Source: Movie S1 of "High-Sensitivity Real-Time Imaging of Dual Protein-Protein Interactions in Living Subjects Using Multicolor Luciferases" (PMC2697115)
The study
The authors build split luciferases, whose two halves give light when the proteins fused to them come together, and test them for imaging protein-protein interactions in cultured cells, mice and Xenopus laevis embryos.

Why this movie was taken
It applies the method to Smad1–Smad4, an interaction in BMP signalling, in one living Xenopus embryo. At the 2-cell stage, mRNAs for CBRN-Smad1 (N-terminal half of a red click beetle luciferase), Smad4-McLuc1 (engineered C-terminal half) and Venus were injected. The embryo was kept 24 h at 13°C, then imaged in D-luciferin on an upright microscope with an EM-CCD camera. Gray is Venus fluorescence, showing the embryo's shape; overlaid pseudocolor is bioluminescence, reporting Smad1–Smad4 interaction (printed colour scale 2200 to 25000; 30 s exposures). Single panel. The clock runs 000:00 to 021:30, apparently h:min, so about 30 min per frame over 44 frames. The bar is unlabelled in the movie; it is 1 mm in the related figure.

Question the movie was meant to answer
Where and when, if at all, does Smad1–Smad4 bioluminescence appear as the embryo develops?

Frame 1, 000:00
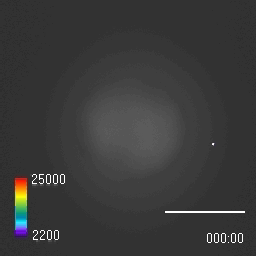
This is a Xenopus embryo injected with three mRNAs, and its cells show no Smad1–Smad4 interaction above the display threshold yet. In BMP signalling, ligands such as BMP4 activate receptors that phosphorylate Smad1; phosphorylated Smad1 then joins Smad4, enters the nucleus and starts transcription of target genes [PMC10897318]. In other work on Xenopus, BMP signalling promotes ventral and epidermal fates, while Chordin and Noggin from the Spemann organizer block it dorsally.

Here each Smad carries half a luciferase, so their association should rebuild an enzyme that oxidises D-luciferin, using ATP and oxygen, and emits light. Venus should independently mark cells that inherited and translated the injected mRNA, but the glow here is faint and has no sharp edge. D-luciferin in the medium is itself fluorescent and adds background in this kind of imaging [PMC4745033], and yolk may add more, so this glow does not yet prove translation. Its brighter part spans roughly 1.2 mm if the bar is 1 mm, about the size of a whole embryo, with two faintly brighter regions that may reflect uneven mRNA inheritance or depth. After 24 h at 13°C the embryo is probably around late blastula to early gastrula, though this blurred view cannot stage it.

No bioluminescence reaches the 2200 floor. BMP signalling may still be low, but scarce fusion proteins or poor luciferin entry could also explain the darkness.

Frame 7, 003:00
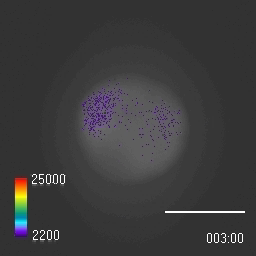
Smad1 and Smad4 are now associating at detectable levels in two opposite flanks of the embryo. The first isolated above-threshold signals appear at 001:30, gather into two loose groups by 002:00, and become denser and wider through 003:00. One flank leads clearly, and only sparse signal lies between them. All of it sits near the 2200 floor, so the speckles are probably pixels just crossing threshold rather than individual cells or nuclei.

The steady rise suggests that complexes are accumulating, plausibly as BMP receptors phosphorylate more Smad1. Growing pools of fusion protein or luciferin entry could also contribute, and overexpressed Smads may pair without strong signalling. The fluorescent glow also strengthens slightly, which fits continuing translation of the injected mRNA, so more reporter is a serious alternative. That glow extends over areas that remain dark in bioluminescence, but it is still too faint and diffuse to show how evenly the mRNA was inherited, and two injection sites could help produce two patches. Without visible axis landmarks, neither flank can be called ventral. Reporter and luciferin are both present here now, so the earlier darkness was not a lasting failure of either, although slow supply of either could have delayed the first light.

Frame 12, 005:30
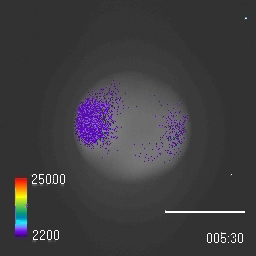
Smad1-Smad4 association is becoming concentrated in the leading flank. Until 004:30 complexes accumulate in both flanks, with sparse signal between them. At 005:00 the middle abruptly falls below threshold and the weaker flank thins to a rim, which only partly refills by 005:30. The leading flank stays bright throughout and ends as a dense, compact domain, though still near the bottom of the scale.

This divergence argues against embryo-wide luciferin entry as the sole driver, because that should raise both flanks together. Receptors may be keeping Smad1 phosphorylated in one region while complexes come apart elsewhere, perhaps where BMP antagonists act. But the drop takes a single 30-min step, and both domains shift outward and in the same direction along the embryo's sides. Rolling of the embryo or early morphogenetic movement could therefore have carried luminous cells toward the edge, and near the 2200 floor a small dimming looks like a large loss. Venus persists and even brightens across the dark centre, so marked tissue has not been lost there.

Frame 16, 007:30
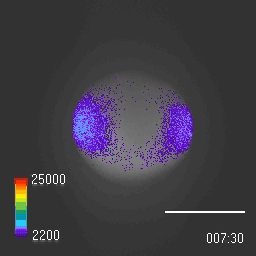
Smad1-Smad4 complexes are now building up in both flanks together. After a slight dip at 006:00, the signal rises at every step to 007:30. The leading flank's core climbs clearly above the floor of the scale, and the lagging flank fills from a sparse rim into a dense domain. That recovery corrects my earlier reading: the divergence at 005:30 was transient, so it is weak evidence against an embryo-wide driver.

The parallel rise suggests a shared cause, such as increasing BMP receptor activity, accumulating fusion proteins or more available luciferin. The spatial pattern needs something more, because the Venus-positive centre stays dark while a sparse bridge links the flanks along one margin. Cells there may have less Smad1 phosphorylation, as expected near BMP antagonists, but the longer light path through tissue at the edges could also favour the flanks.

The embryo also widens slightly along the flank-to-flank axis, possibly through gastrulation movements or a small roll. No landmark shows whether the dark centre is dorsal.

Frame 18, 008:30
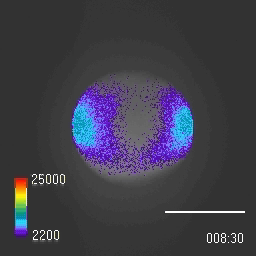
Smad1-Smad4 association is rising faster in both flanks, and the lagging flank has nearly caught up. Both cores climb together at 008:00 and again by 008:30. Since 007:30 the leading core has gained about 40% and the lagging core about 70%, if the scale is linear, while the light above threshold from each flank has nearly doubled as the domains grow. They widen inward and fill in the bridge along one margin, narrowing the dark centre. That spread need not mean newly responding cells: a common rise, or light scattered from the cores, would lift dim neighbours over the threshold.

The embryo's outline barely changes, so the gain is more likely local complex build-up than luminous tissue moving in. Venus in the dark centre dims slightly over the same hour, however, so a small shift in which tissue faces the camera is possible. BMP receptors may be phosphorylating more Smad1, although growing fusion-protein pools or luciferin supply would also raise both sides together. The other margins stay much dimmer than the flanks, so the longer light path at the edge, which I suggested earlier, cannot alone explain the pattern. Regional signalling or uneven mRNA inheritance remains possible.

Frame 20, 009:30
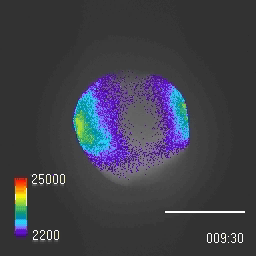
Smad1-Smad4 complexes keep building up in both flanks, while the embryo itself now changes shape or turns. At 009:00 both cores brighten by about 30% within an almost unchanged outline, so that step is best explained by more complexes, or by more reporter or luciferin. By 009:30 the leading core climbs to roughly the middle of the scale, while the lagging flank gains only small peaks and its domain narrows against the embryo's edge.

In that same step the embryo shortens between the flanks and its margins become angular. The lagging core slides about 0.15 mm along its side, if the bar is 1 mm, while the leading core hardly moves. This suggests a turn or tilt combined with real deformation, perhaps from gastrulation or later tissue movements. The renewed asymmetry may therefore reflect luminous tissue moving relative to the camera rather than unequal Smad association.

Signal also thickens at the previously sparse margin opposite the bridge, as the bridge itself thins. The Venus-positive centre remains mostly dark, so the regional difference persists through the movement.

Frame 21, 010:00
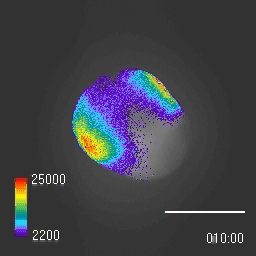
Smad1-Smad4 association now appears as two strong domains joined by a luminous band, on an embryo that has turned sharply. Both cores travel the same way around the embryo's circumference, as expected for rotation in the plane of view. The margin between the flanks that was sparse fills with signal, while the bridge on the opposite side gives way to dark, Venus-positive tissue. That exchange suggests a roll as well, so the new horseshoe pattern probably reflects a different face of the embryo rather than cells switching on or off within 30 min.

Both cores also climb from around mid-scale to near its upper part. More Smad complexes, reporter or luciferin could explain this shared rise, although turning bright tissue toward the camera may exaggerate it. The lagging flank's recovery supports orientation as a cause of the 009:30 asymmetry.

A shallow notch now indents the luminous margin. It could be a fold or groove made by morphogenesis, but it cannot be identified as the blastopore or a neural structure.

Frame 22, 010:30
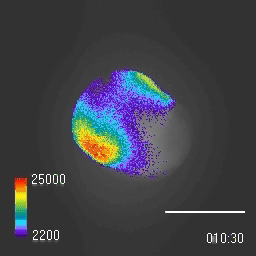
The embryo keeps turning, and its two Smad1–Smad4 domains now change in opposite ways. The larger domain broadens and carries about a quarter more light, its core edges closer to the top of the scale, and its peak moves slightly inward from the edge. The opposite domain dims by only about a tenth, from roughly two-thirds of the scale to just above its middle, and stays pressed against its margin. Both domains and the notch travel the same way around the circumference, so a modest in-plane rotation continues. A roll bringing the larger domain toward the camera and the other over the edge would explain the opposite changes without invoking rapid assembly and loss of complexes. Real local changes in BMP signalling remain possible.

The luminous band between the domains also brightens beside the larger core, through more complexes or scattered light. The notch deepens while moving with the tissue, which supports a true fold or groove, although a changed viewing angle could exaggerate it. Venus-positive tissue on the far side stays mostly below threshold, so the regional difference survives the turn.

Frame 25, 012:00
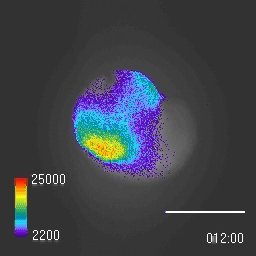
Smad1–Smad4 bioluminescence now declines in both domains, the first sustained shared fall since the strong build-up began. Total light holds level at 011:00 and then drops by almost a tenth. The larger core dims by about 10% from its 010:30 level and remains in the upper quarter of the scale, while the opposite domain, already fading at 010:30, loses about 30% and falls from mid-scale to near its lower third. The larger peak also moves farther from the edge, exposing a dim rim, so the tissue is still turning or deforming. My earlier roll explanation, with bright tissue coming toward the camera, does not by itself predict this core's dimming.

Fewer complexes, as BMP receptor activity falls or dephosphorylation of Smad1 gains, could lower both domains. Luciferin depletion or loss of the fusion proteins as injected mRNA decays would do the same.

The connecting band nevertheless brightens by 012:00, and signal, after fluctuating, extends into formerly dark Venus-positive tissue. Light is therefore partly redistributed, probably by tissue movement, rather than uniformly lost. The notch deepens and its flank dims toward threshold, which favours continued folding, though viewing angle still matters.

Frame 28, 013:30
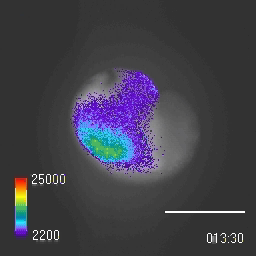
Smad1-Smad4 bioluminescence now falls throughout the luminous tissue, step by step and without a rebound. The larger core drops from the upper part of the scale to around its middle, while the opposite domain sinks from the lower third almost to the floor. The connecting band fades with them, and the notch's flank goes dark. Both domains stay nearly in place, so turning is a poor explanation for this loss.

A shared decline points to an embryo-wide cause. BMP receptors may be phosphorylating less Smad1, letting complexes come apart, but luciferin depletion or turnover of the fusion proteins would look much the same. Venus persists and looks brighter in the dark tissue, so the embryo has not simply lost its translated protein; a stable Venus could still outlast the Smad fusions.

The retreat of signal from the band and far side shows that the redistribution I inferred at 012:00 was short-lived. The notch and a second indentation beside the opposite domain persist, consistent with real folds in the embryo.

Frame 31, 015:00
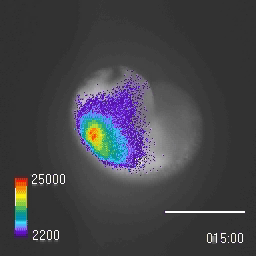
Smad1-Smad4 light is now gathering into one focus of the larger domain while it keeps fading in the opposite one. At 014:00 the broad core resolves into two peaks. The peak nearer the notched side then climbs at each step, and its centre is about 50% brighter by 015:00 than at 013:30, close to the earlier maximum at 010:30 but not above it. The other peak gains little.

The embryo as a whole is not recovering: its total light slips by about 5% over the same 90 min, and the larger domain's total stays within about 6%. The lit area shrinks by nearly a quarter as the focus sharpens. That fits concentration of existing luminous tissue, through folding, compaction or a turn toward the camera, about as well as a true local rise in complexes under stronger BMP receptor input. An embryo-wide luciferin or reporter shortage alone would not raise one focus, but it could still underlie the general decline.

The opposite domain thins to scattered signal, yet its Venus-positive lobe remains in view with a sharp edge. That tissue has therefore not rolled away, favouring fewer complexes or local reporter loss. Venus itself keeps brightening and its edges look clearer, so continued translation, a move into focus, or both are likely. The cleft beside it persists, suggesting continuing morphogenesis, though the stage remains uncertain.

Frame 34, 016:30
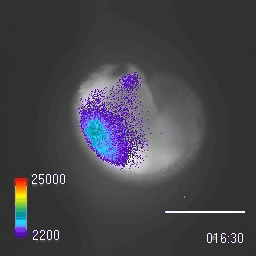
Smad1-Smad4 light collapses in the focus that had just brightened, while a small site beside the notch stands out. The focus slips only a little at 015:30, then falls quickly through mid-scale to the lower third by 016:30, a little under half of its 015:00 peak if the scale is linear. It hardly moves, so rotation is an unlikely cause. Total light falls too, by about a third, so this is a real loss and not only a spreading of the earlier focus. Falling BMP receptor activity with Smad1 dephosphorylation could separate the complexes, and loss of the fusion proteins or of luciferin could add to the decline. The peak at 015:00 was therefore transient.

The cluster near the notch lies in tissue that was already luminous at 014:30. It dims toward 015:30, re-emerges at 016:00 and strengthens slightly by 016:30, all near the floor of the scale, and it looks distinct mainly because the tissue around it thins toward threshold. It is therefore weak evidence against a shared luciferin shortage, and folding or movement could concentrate dim light there.

Venus persists and still brightens in the near tissue, and the cleft edge straightens, so the tissue remains in place and is probably still reshaping.

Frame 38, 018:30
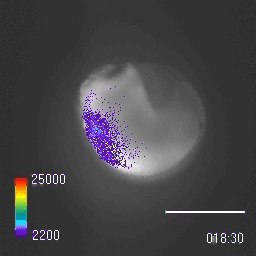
Smad1-Smad4 association is fading almost everywhere it remained, including the small site beside the notch. The main domain loses light at each step, and its focus falls from the lower third of the scale to just above the floor, fastest until 017:30 and more slowly after that. The notch cluster is still present at 017:00, thins sharply by 017:30 and is gone by 018:00, so it was a brief, near-threshold feature.

The remaining light clings to the outer flank, which probably reflects where signal was strongest before, since a proportional decline would push dimmer tissue below threshold first. Dephosphorylation of Smad1 as BMP receptor input wanes could separate the complexes, but decay of the injected mRNA and fusion proteins, or less luciferin, fits equally well.

Venus, which had been brightening for hours, levels off by about 017:30 and then dims slightly in the near tissue. That plateau is consistent with fading translation as injected mRNA decays, which would also limit new fusion protein, although focus could contribute. The Venus-positive tissue stays in place, and the cleft sharpens into an angular edge against the dimmer lobe. That argues against rotation or tissue loss and suggests the embryo is still reshaping.

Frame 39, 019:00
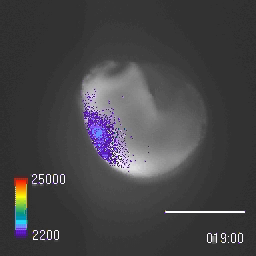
Smad1-Smad4 association has paused in its decline. Total light and the number of lit sites in the remaining outer-flank domain both stay level over this step, within about 5%. The domain draws in slightly and its core becomes a more continuous, slightly brighter patch, still in the lowest part of the scale and no brighter than at 018:00. A gain this small in one 30-min step is close to the flicker expected near the floor, so it is a pause in the decline rather than evidence of renewed BMP signalling.

If it holds, Smad1 phosphorylation and dephosphorylation may be near balance in these cells, although a slight concentration of luminous tissue by movement would look the same. The whole embryo shifts a little, and the Venus-marked tissue beside the cleft changes shape slightly, so movement is a real possibility. Venus-positive tissue elsewhere stays dark, with no new site of association.

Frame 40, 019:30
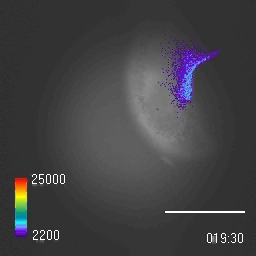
The embryo abruptly changes posture and position in a single 30-min step, and its Smad1–Smad4 signal goes with it. The rounded, cleft body is replaced by a longer, crescent-shaped one with a blurred edge, displaced from its former place, where only a diffuse haze remains. An embryo released from its vitelline envelope, or a tailbud-like embryo uncurling and rolling, could do this. Rupture of the tissue is also possible, and no envelope or clear body axis is visible to decide.

The luminous domain now lies on the opposite side of the view, as a bent strip with a sharp outer border and a thin projection. Its core stays in the lowest part of the scale but covers more area, so the same cells have probably been turned and reshaped rather than newly activated. Continued light requires ATP, suggesting that these cells remain metabolically active. Dimmer Venus probably reflects focus or orientation, although protein leakage is possible. The new view also leaves the pause at 019:00 untestable.

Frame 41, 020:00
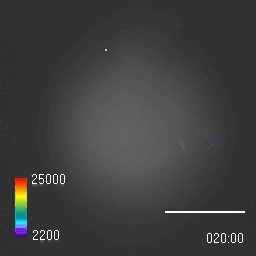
The embryo has almost certainly left the imaged region or focal plane, so the near-total loss of Smad1–Smad4 light says nothing about the complexes themselves. The Venus-marked crescent and its luminous strip vanish together in one 30-min step, whereas dephosphorylation of Smad1 would remove the bioluminescence and leave the Venus-bearing tissue in place. Only a few near-floor pixels remain on the side the embryo had shifted toward, beside a faint bulge in the fluorescent glow, so they are perhaps stray light from the displaced body.

Coming straight after the 019:30 jump, this suggests a freely moving embryo. In other work, Xenopus tailbud embryos begin spontaneous movements around stage 26 and, once freed from the vitelline membrane, glide on beating epidermal cilia by about stage 28 [PMC9445888]. Either could carry this one away; drift or handling is also possible, and the stage here is not known. Rupture, which I raised at 019:30, now seems less likely, because only a faint sliver stays behind rather than a mass of tissue.

A smooth central haze persists without the embryo, so much of it is probably background fluorescence. It is brighter and wider than the glow at 000:00, when the embryo was in place, so something has been added since: light from the embryo just out of view or focus, or some dispersed Venus.

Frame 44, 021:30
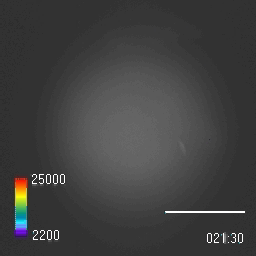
The embryo does not return to view, so these last 90 min say nothing about whether its Smad1-Smad4 complexes persist. The near-floor pixels recur in the same place at 020:30, then are gone by 021:00, with at most one dark speck at 021:30. That repetition favours faint light from the displaced embryo over random noise, perhaps as it moved farther off or dimmed.

The central haze does not fade as leaked Venus diffusing away should. It brightens slightly by 020:30, by about a tenth above the surrounding field, and then stays nearly level at the centre. Background fluorescence, perhaps from luciferin in the medium, is therefore likely, but a constant background would not brighten, so an out-of-focus embryo or slowly dispersing Venus may contribute. The small sliver stays fixed, probably residue rather than living tissue.

The interpretable record therefore ends at 019:30: Smad association appeared from 001:30 in two flanks, total light peaked around 010:30 to 011:00, one focus brightened again until 015:00 as the total fell, and the rest waned. Changing BMP signalling could explain this, but reporter supply, luciferin and embryo movement were never separated from it.

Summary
In BMP signalling, activated receptors phosphorylate Smad1, which then joins Smad4 and regulates target genes in nuclei. In this embryo their association rebuilds a luciferase, while Venus marks cells that translated the injected mRNA. No association is detectable at 000:00. The first signals appear at 001:30 and gather in two opposite flanks by 003:00. Both flanks brighten strongly by 008:30, around a Venus-positive centre that stays mostly dark. The embryo turns and deforms between 009:30 and 010:30, showing two domains joined by a luminous band. Total light peaks at 010:30 to 011:00 and falls by about 40% by 013:30. One focus of the larger domain then brightens by about half until 015:00, while total light goes on slipping and the lit area shrinks, so this is largely a concentration of light. That focus drops to a little under half by 016:30, and only weak signal remains in the outer flank by 018:30, although Venus-bearing tissue persists and folds. The embryo changes posture at 019:30 and leaves view at 020:00. Later darkness therefore says nothing about Smads. The haze remaining without the embryo is brighter than the whole 000:00 glow, so that first glow cannot be taken as proof of translated Venus.

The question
The movie answers this partly. Smad1-Smad4 bioluminescence does appear: from 001:30, in two opposite flanks (clear at 003:00 and 008:30), then as regional domains that peak around 010:30 to 011:00 (012:00 shows the pattern), sharpen into one focus at 015:00 and wane by 018:30. The timing on this clock is clear until 019:30. The anatomy is not, because the embryo turns and no frame identifies dorsal, ventral, head or tail, or a definite stage. Nor does the movie show that BMP drives the changes: mRNA inheritance, fusion-protein levels, luciferin supply, tissue depth and movement remain alternatives, and no non-interacting Smad control is shown. The companion Smad2-Smad4 movie helps a little. There, with the same Smad4 half, light starts in one cap along a single margin at about 004:30 to 005:00 and spreads as a crescent, so the two-flank pattern is not a fixed result of the reporter. One embryo each, in unknown orientation, cannot settle it.

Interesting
First, one focus brightens to a second peak from 014:00 to 015:00 while the opposite domain fades, then falls to a little under half by 016:30. Total light did not rise with it, so folding or compaction of luminous tissue is a strong alternative to a local pulse of BMP signalling. I am confident of the brightening, much less of its cause. Phospho-Smad1 staining at matched times and a co-injected full-length luciferase would separate these.

Second, Venus brightens through most of the movie, levels off by about 017:30 and is far brighter at 018:30 than at 008:30, while Smad light wanes after 011:00. Complexes may be separating, or stable Venus may outlast the fusion proteins; clearer focus could also contribute. Confidence in the divergence is moderate. Western blots of both fusions, added luciferin and a BMP receptor inhibitor would test this.

Third, the embryo turns from 009:30 to 010:30, then leaves abruptly by 020:00. Epidermal cilia or muscle twitching could explain the late departure, since tailbud embryos show both in other work [PMC9445888], but drift or handling could too; confidence is low. Faster brightfield imaging, with cilia or muscle blocked, would help.

